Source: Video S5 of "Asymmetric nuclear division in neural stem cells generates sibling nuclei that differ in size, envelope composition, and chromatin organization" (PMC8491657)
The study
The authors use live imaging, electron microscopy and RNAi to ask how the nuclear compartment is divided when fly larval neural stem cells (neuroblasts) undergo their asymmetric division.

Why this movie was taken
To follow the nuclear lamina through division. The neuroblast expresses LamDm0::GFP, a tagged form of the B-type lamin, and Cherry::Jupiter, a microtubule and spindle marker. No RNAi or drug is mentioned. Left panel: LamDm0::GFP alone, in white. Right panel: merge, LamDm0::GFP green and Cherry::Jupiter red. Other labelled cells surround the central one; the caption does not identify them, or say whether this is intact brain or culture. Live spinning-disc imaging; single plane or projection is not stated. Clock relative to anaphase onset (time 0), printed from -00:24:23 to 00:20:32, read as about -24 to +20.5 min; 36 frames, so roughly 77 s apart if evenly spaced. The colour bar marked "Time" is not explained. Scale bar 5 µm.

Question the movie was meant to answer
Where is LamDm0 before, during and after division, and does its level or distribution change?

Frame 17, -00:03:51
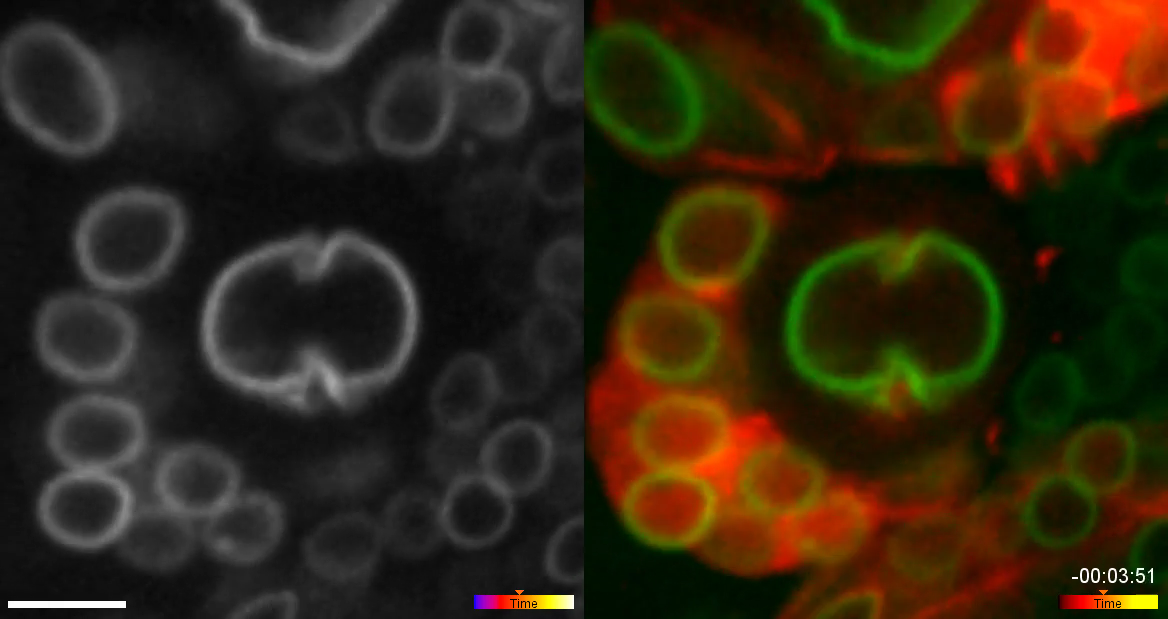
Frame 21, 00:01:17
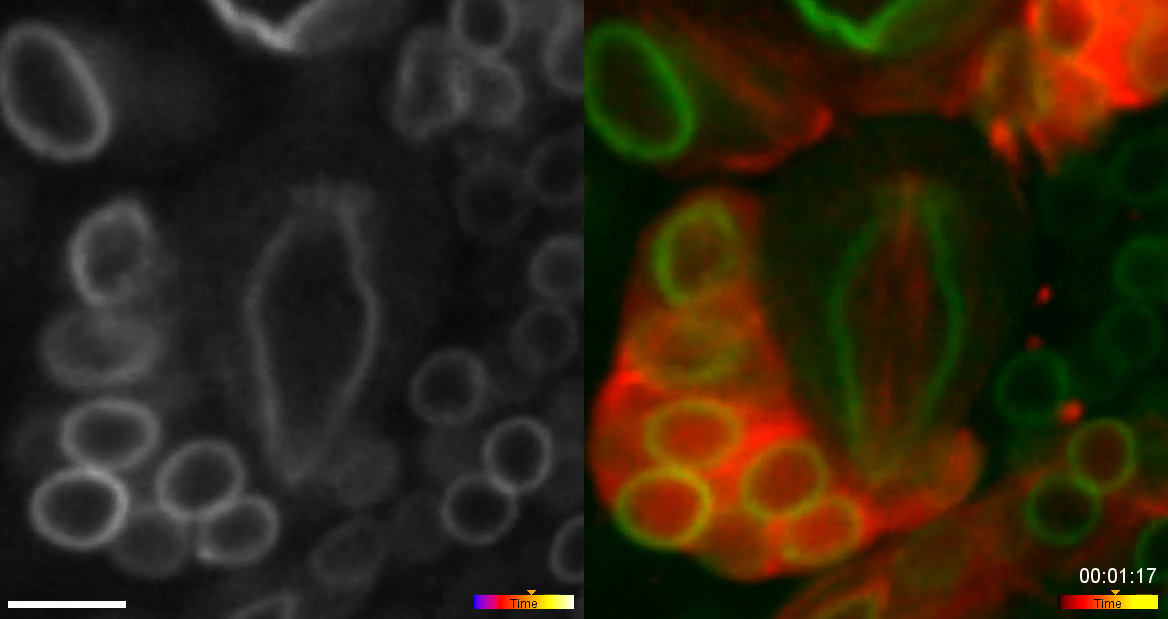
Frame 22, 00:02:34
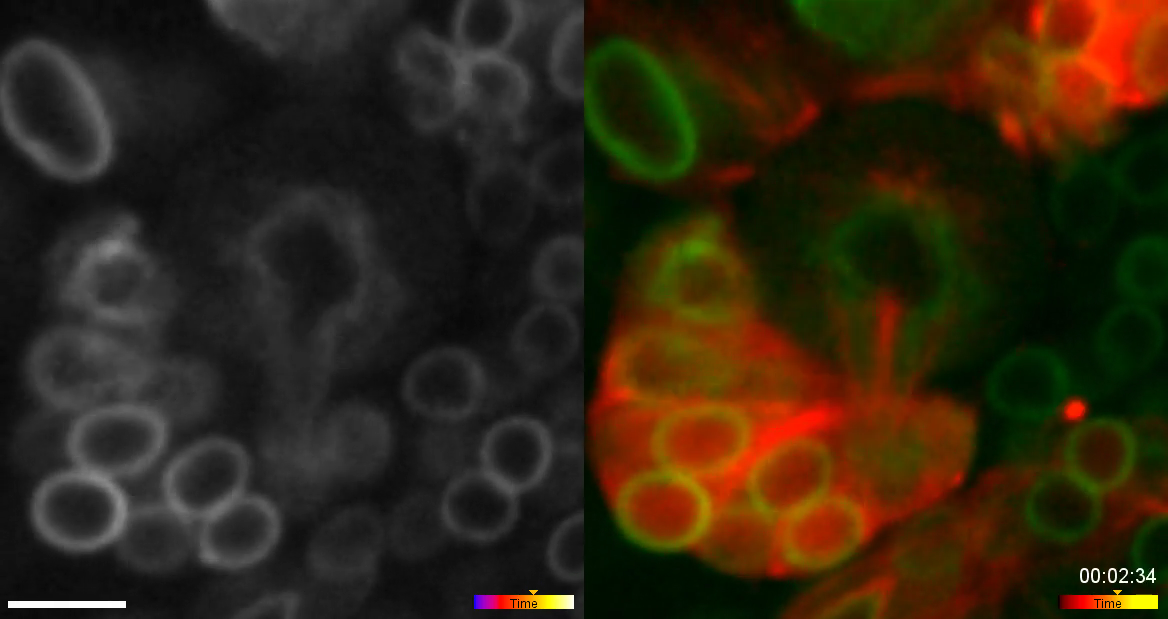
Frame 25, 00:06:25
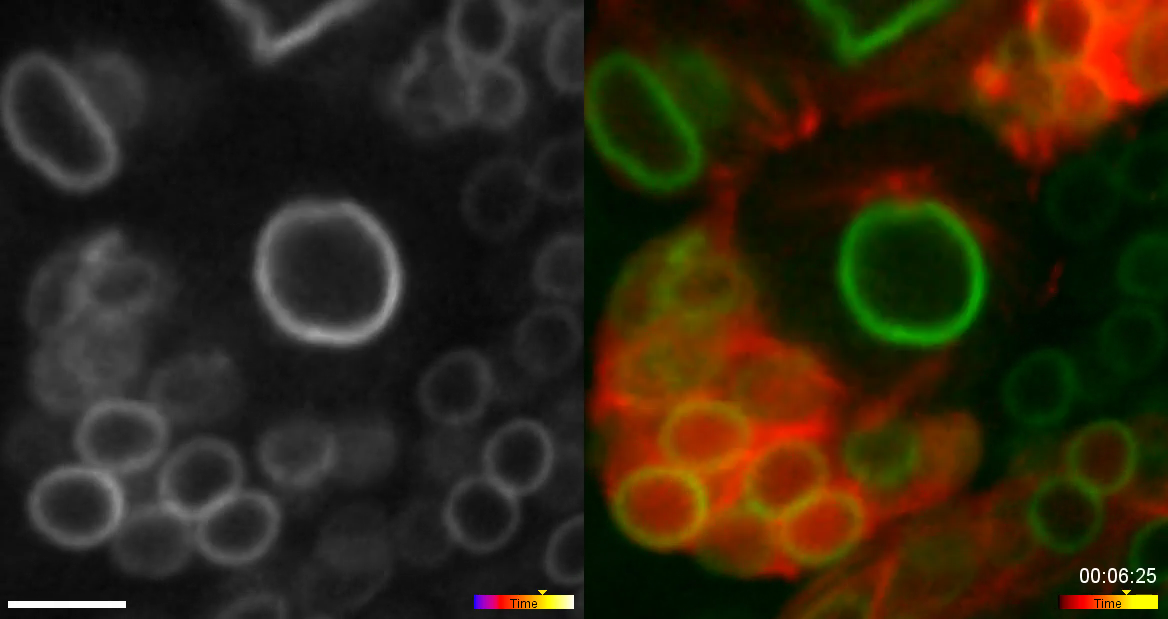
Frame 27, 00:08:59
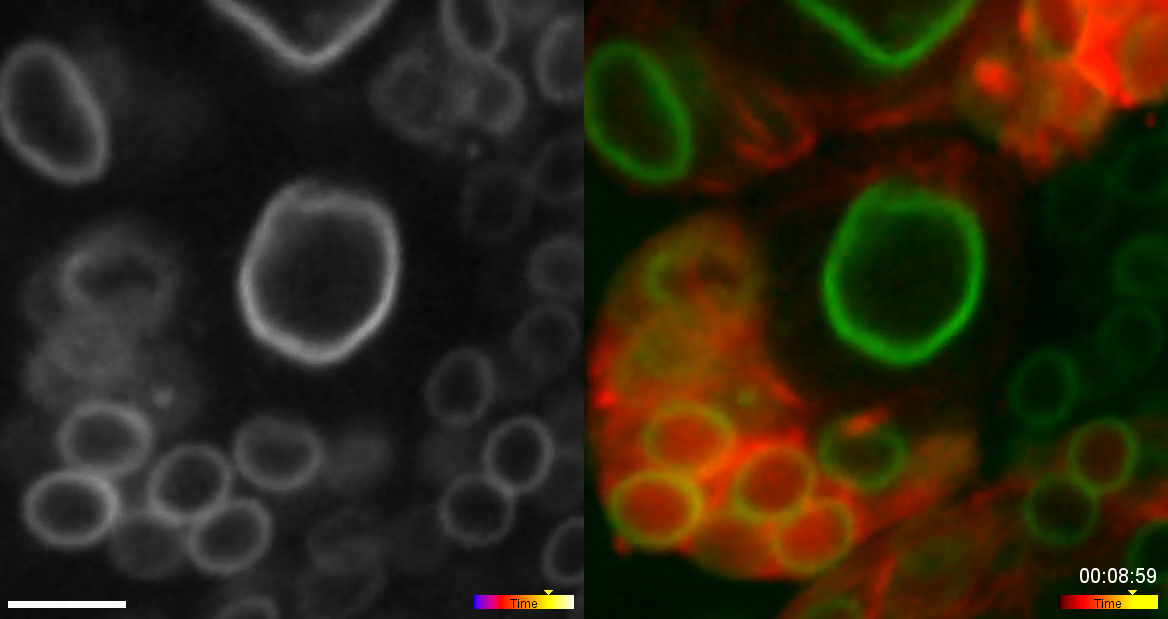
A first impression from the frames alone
The symmetric lamin shell becomes an off-centre keyhole within 77 s, and the neck is lost before the bulb. Seen: at 1:17 the LamDm0 shell is a long, nearly symmetric spindle shape. At 2:34 it is a bulb in the large-cell half with a narrow neck around a thick Jupiter bundle. The bundle stops abruptly at the base of the bulb, and fainter Jupiter fibres run alongside the neck. At 3:51 the neck's LamDm0 is gone while the bulb persists as a small ring. No furrow is resolved at 2:34. Inference: bundling central-spindle microtubules may pinch the old envelope off-centre, so that most surviving shell goes to the stem cell before the cell itself is cut. Early lamin loss in the neck could mark a specialised membrane zone where the nucleus is severed. A tilt or focus shift could exaggerate the shape, because the large neighbouring nucleus is also cut obliquely at this time.

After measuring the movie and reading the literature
Stem cell nucleus pinches off unevenly around spindle
In one dividing fly neural stem cell the lamin-lined nuclear envelope changes from a long spindle shape to a lopsided keyhole and then to a small ring in the stem-cell half, which matches the sealing around the central spindle that the source paper already describes.

What could not be tested comes first. This is one untreated cell with one envelope marker at 77 s intervals, so the movie cannot show what causes the shape. The one comparison I could run on the possible new part, early lamin loss in the neck, came out mostly against it.

A fly neuroblast keeps a lamin-supported envelope around its spindle and must turn it into one large and one small nucleus. In this cell (1 of 1) the shell goes from a near-symmetric spindle shape about 5 µm wide at 1:17 to a bulb about 4.5 µm wide with a neck about 2 µm wide at 2:34. A thick Jupiter bundle ends at the bulb's base. One of three neighbouring nuclei dims at that frame and two do not, so some blur may come from tilt.

Two statements need correcting. A furrow is already forming at 2:34: the right cell edge has moved in about 2 µm, although that edge is noisy and the left is hidden. The neck is also not 'gone' at 3:51; it is still 37 against 25 grey levels in plain cytoplasm. Its share of the bulb signal falls 0.79 to 0.35 to 0.17, mainly because the bulb doubles in brightness.

The off-centre keyhole appears in 2 of 4 other movies opened, with CD8 and an ER marker. The latrunculin cell, without a furrow, instead seals at both ends of the central spindle and gives more equal nuclei. That fits the idea that the central spindle sets the sites, but as two sealing points rather than a squeeze.

All this is the source paper's main result. It places sealing at about 200 s, between frames 22 and 23, shows a lamin keyhole at 154 s and a Klaroid series with schematic, finds nuclear division in 242 of 242 cells that failed cytokinesis, and reports failed nuclear division when the central spindle is missing. Those perturbations were not repeated here.

The paper does not, in what I read, time lamin loss in the neck against membrane loss. By ratio, lamin falls faster than ER or CD8; in absolute terms neck lamin (24 to 15 in 154 s) fades no faster than neck ER (84 to 40 in 120 s). Different cells, one each, so this is weak either way. In male meiosis lamin stays on strings between sister nuclei, a nearby precedent; in Dictyostelium the envelope also opens around the central spindle. I give the neck-specific idea 5%. The finding is real in outline and already published.

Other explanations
1. The furrow pinches the nucleus. For: cell and nuclear walls narrow together in the mmc2 cell, cortical furrowing starts slightly before nuclear narrowing (Fig 3D, n = 10), and a furrow is present here at 2:34. Against: 242 of 242 cytokinesis-failed cells divided the nucleus, and mmc7. As sole cause 3%; it may well shape the neck in untreated cells, and this movie cannot separate the two.
2. Tilt or focus artefact. For: 1 of 3 neighbours dims at frame 22. Against: 2 of 3 steady; shape repeats in 2 other cells. 2% as the cause.
3. Neck-specific lamin disassembly marking a severing zone. For: lamin neck/bulb ratio falls faster (0.79 -> 0.17 in 154 s) than ER (0.76 at 3:00 to 0.39 at 5:00) or CD8 (0.80-1.13 throughout). Against: the absolute neck signal declines no faster for lamin (24 -> 18 -> 15 in 154 s) than for ER (84 -> 68 -> 40 in 120 s); the ratio falls because lamin returns to the bulb; lamin is not fully gone; CD8 and ER windows include cytoplasmic membrane below the bulb. About 5% as an additional process.

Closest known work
PMC8491657 (source, opened): same marker, shape, stage and mechanism, tested by perturbation. Left over: only the time course of lamin in the neck, n = 1 here.
PMC5004606 (opened, passages): Drosophila male meiosis I; B-type lamin stays on the spindle envelope, the envelope constricts with the furrow, and lamin returns to sister nuclei while staying on string-like remnants between them. Same kind of lamin remnant in the neck; meiotic cell, PDI and fixed lamin, longer timescale.
PMC8932920 (opened, passages): Dictyostelium semi-closed mitosis; envelope opens around the central spindle at karyokinesis and is resealed. Similar geometry, other organism and molecules.
PMC10281029 (dispatch on the source): tried, not in the open collection. PMC8834467, PMC10216430, PMC6706241, PMC11835388: search results only.

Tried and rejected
Splice or repeats: frame differences 5.3-8.8, none zero. Saturation about 0.2% of pixels. Whole-field focus loss: 2 of 3 neighbours steady. Full furrow width at 2:34: left-edge search is clipped at its start by bright red, so only the right edge is used. At frame 23 the right edge did not move further inward everywhere (y=370: 385; y=380: 372, against 359 and 351 at frame 22), so that edge is noisy by up to about 1 µm. Integrated neuroblast/GMC lamin (2.4, 3.5, 4.0) not used: single plane, and the GMC box includes neighbours. Frame 21 neck value (ratio 1.21) is the whole-shell wall, not a neck. In my first version I counted mmc7 as a keyhole repeat; it is nearly symmetric, so the count is now 2 of 4.

